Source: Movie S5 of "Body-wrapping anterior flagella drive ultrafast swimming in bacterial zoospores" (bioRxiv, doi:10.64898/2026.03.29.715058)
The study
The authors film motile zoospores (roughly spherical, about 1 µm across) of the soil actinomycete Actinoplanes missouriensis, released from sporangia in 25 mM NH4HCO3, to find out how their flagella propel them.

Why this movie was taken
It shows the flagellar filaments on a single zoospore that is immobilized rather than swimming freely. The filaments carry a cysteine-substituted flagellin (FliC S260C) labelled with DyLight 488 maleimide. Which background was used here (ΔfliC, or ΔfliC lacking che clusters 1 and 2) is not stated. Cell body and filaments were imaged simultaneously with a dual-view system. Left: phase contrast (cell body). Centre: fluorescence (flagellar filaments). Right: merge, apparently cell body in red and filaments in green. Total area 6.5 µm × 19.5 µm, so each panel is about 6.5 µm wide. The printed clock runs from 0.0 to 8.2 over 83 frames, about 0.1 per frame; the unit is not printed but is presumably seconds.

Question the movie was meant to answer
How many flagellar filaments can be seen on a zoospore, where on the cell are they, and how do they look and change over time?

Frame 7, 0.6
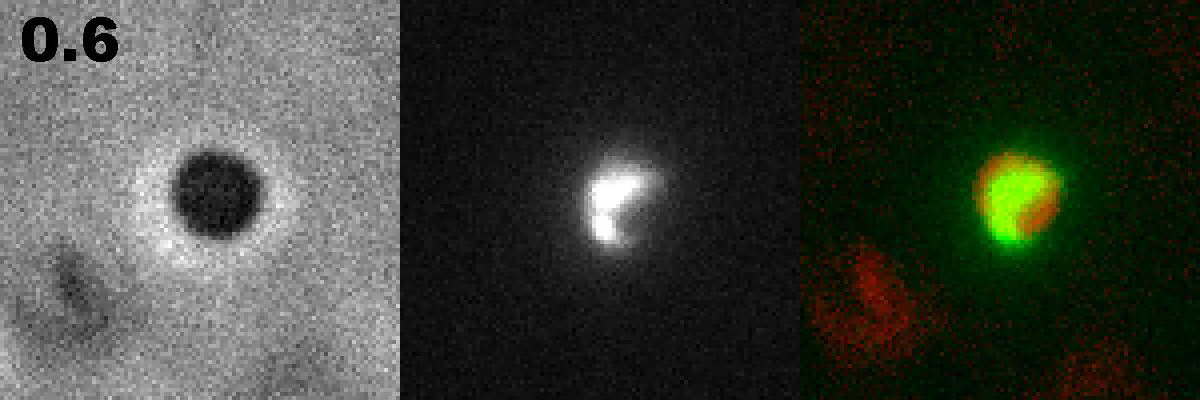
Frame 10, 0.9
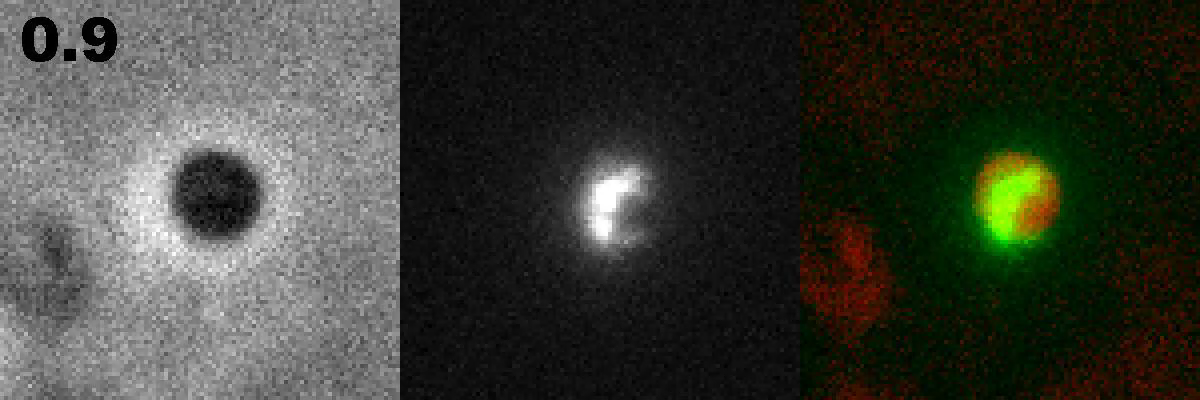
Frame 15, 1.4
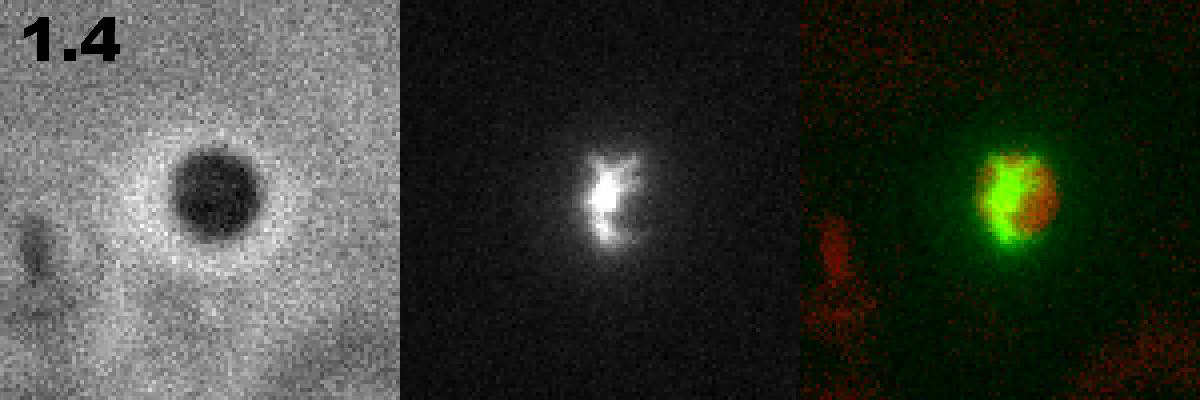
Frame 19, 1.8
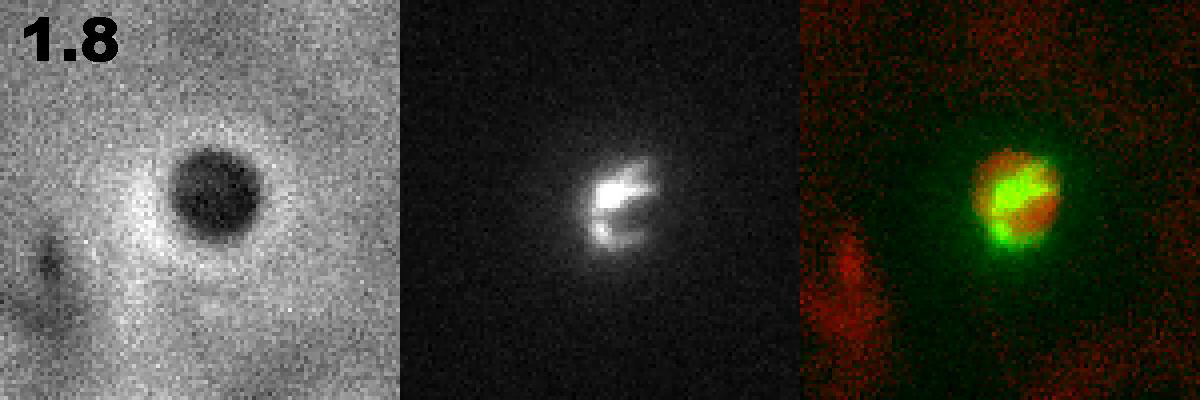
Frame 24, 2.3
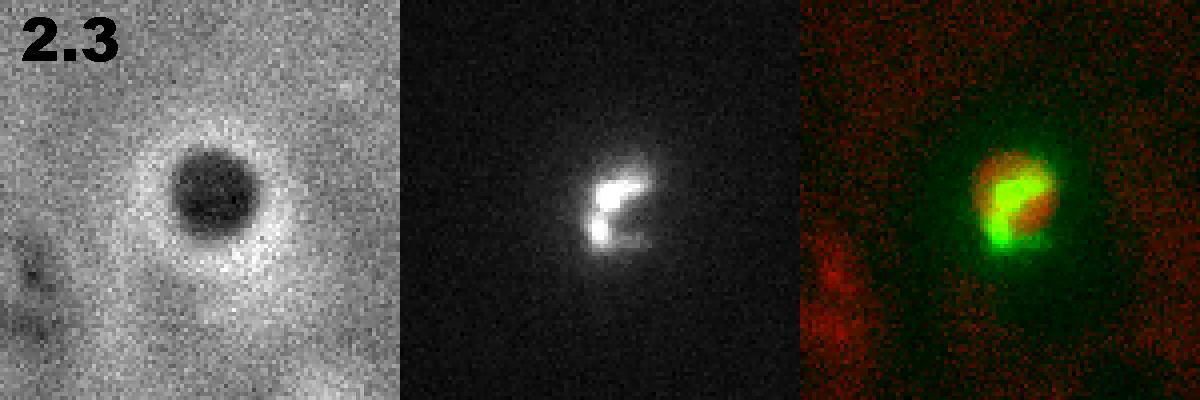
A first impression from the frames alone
Two bright FliC spots recur at the same two places, about 0.6 µm apart: candidate filament insertion sites. Frames: across the contact sheets the mass repeatedly condenses into bright spots at two stations by eye. Both show at 0.4, 1.8, 2.3, 3.5 to 3.7 and 4.9; mainly the upper at 3.0 to 3.2 and 7.1 to 7.9; mainly the lower at 5.1 to 5.3, 6.2 to 6.3 and 8.0. The arms change direction many times, but the spots seem to return to the same places relative to the body. Knowledge: a filament is fixed to the cell only at its hook, so recurring fixed points are what two neighbouring bases should produce. Inference: the zoospore may carry two separate insertion sites or tufts on one face. The notes judged the base question from gaps in single frames and did not test position recurrence. Crossing points or end-on segments could also make spots, but would be less likely to return to the same pair of places.

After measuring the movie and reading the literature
Two recurring bright spots on a stuck spore
On the one stuck bacterial spore filmed, the glowing flagella often brighten at two places half a micrometre apart, but simulated flagella attached at one site or over a patch give similar pairs, so the spots do not tell us where flagella attach.

First, what could not be done: nothing here marks a flagellar hook or motor, and only one immobilized zoospore was filmed. Attachment sites were therefore never seen.

The reader saw two bright spots recurring at fixed places in labelled flagella and proposed two insertion sites. The spots are real in this cell. With frames registered to the stationary body, the upper appears in 64 of 83 frames, the lower in 56 and both in 41, 0.54 ± 0.08 µm apart. The reader's refuting result, a single broad peak, was not found.

The pattern is less tidy than described. It is cleanest in the first half, where 17-81 camera pixels are clipped. In 10 of 83 frames, including all of 55-60, a maximum sits between the stations, and in frames 71-80 the upper spot slides about 0.15 µm. The two-mode preference weakens to 11 BIC units in frames 55-83. Successive frames resemble one another, so independent configurations are few.

A cluster of labelled bases should be a steady part of the image. Late in the movie the midpoint varies by 10%, the stations by 19% and 21%.

Would one site make two recurring spots? I simulated curved filaments on a sphere, varying number, length, stiffness, viewpoint, blur and clipping. Bimodality as strong as observed appeared in 20 of 60 one-site, 23 of 60 patch and 25 of 60 two-site cells. The reader's argument, that overlaps would seldom return to the same pair of places, therefore fails. The steady midpoint was matched by 25, 10 and 7 of 60, and in nearly unclipped late frames by 31, 16 and 8 of 100. That leans against two sites only two- to fourfold.

Some measurements go against my reading. No model readily gives the trade-off in brightness between the stations (3, 4 and 7 of 60 for one site, patch and two sites), so filament motion is more coordinated than modelled, and two sites do slightly best. Scatter as tight as observed is rare for a patch (8 of 60).

Swimming cells in S4 show pairs at widely varying separations, with more than one cell in some frames; neither S4 nor S6 tests fixed sites.

The paper marks arms, not spots, in this cell and counts about ten filaments on one hemisphere. Its one TEM cell has filaments leaving along a broad outline. Two-bundle cocci are known from structural work; the 2011 flagella paper was inaccessible.

Conclusion: recurring spots are seen in one cell; overlap and projection is the inferred cause; two sites remain possible, about 15%.

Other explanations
1. Two insertion sites about 0.5 µm apart. For: bimodality, little position correlation, anticorrelated brightness. Against: steadier midpoint, intermediate maxima in 10/83 frames, sliding upper spot; matches midpoint criteria in 7/60 (full) and 8/100 (late), and all of bimodality plus midpoint in 0/60 and 6/100, against one-site 6/60 and 19/100, patch 2/60 and 11/100. Two sites with constantly bright bases reach the observed midpoint floor in 0/30. About 15%.
2. Body rocking, invisible in phase contrast on a sphere, moving fixed sites. For: sliding maxima. Untested: no orientation marker. About 7%.
3. Display clipping alone. For: clipped early frames. Against: spots remain in lightly clipped late frames (0-17 pixels), though bimodality there is weak. About 3%.
4. Repeated frames: rejected; minimum frame difference 4.6 grey levels.

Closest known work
Nearest opened: PMC7175107 (passages): magnetotactic coccus MO-1 has two sheathed seven-flagellum bundles on one side of an ovoid body. Same: the two-bundle arrangement proposed here. Differs: that is structural evidence; here there is none. What is left as new: only recurring brightness on one cell, with no established biological meaning.
PMC3569393 (passages): Actinoplanes spores have polar or peritrichous flagella; no two-site layout in the passages read.
PMC3067456 (Uchida 2011, A. missouriensis spore flagella; tried, not in the open collection): most likely to show base positions, unchecked.
PMC5711944 (abstract opening only): P. putida polar tuft, wrapping, fluorescence imaging.

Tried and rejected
Maxima histograms at six settings and by time half; kymograph; mean, 5th-percentile and CV maps; station runs; three rounds of simulation. Positive control: two sites with bright bases give a median BIC gain of 471. The mean-image double peak was rejected as evidence: shallow (207 to 186 to 187) and its lower peak moves from y 224 (all frames) to 209 (frames 55-83). S4 does not reproduce a fixed separation: an automatic search of 136 frames found two maxima in 102; 27 lie over 5 µm apart (different cells) and the other 75 range from 0.17 to 1.47 µm, with noise and several cells not excluded. Correction: my first report gave wrong numbers for the BIC range and the autocorrelation lag, and quoted odds too strong; all are replaced here.

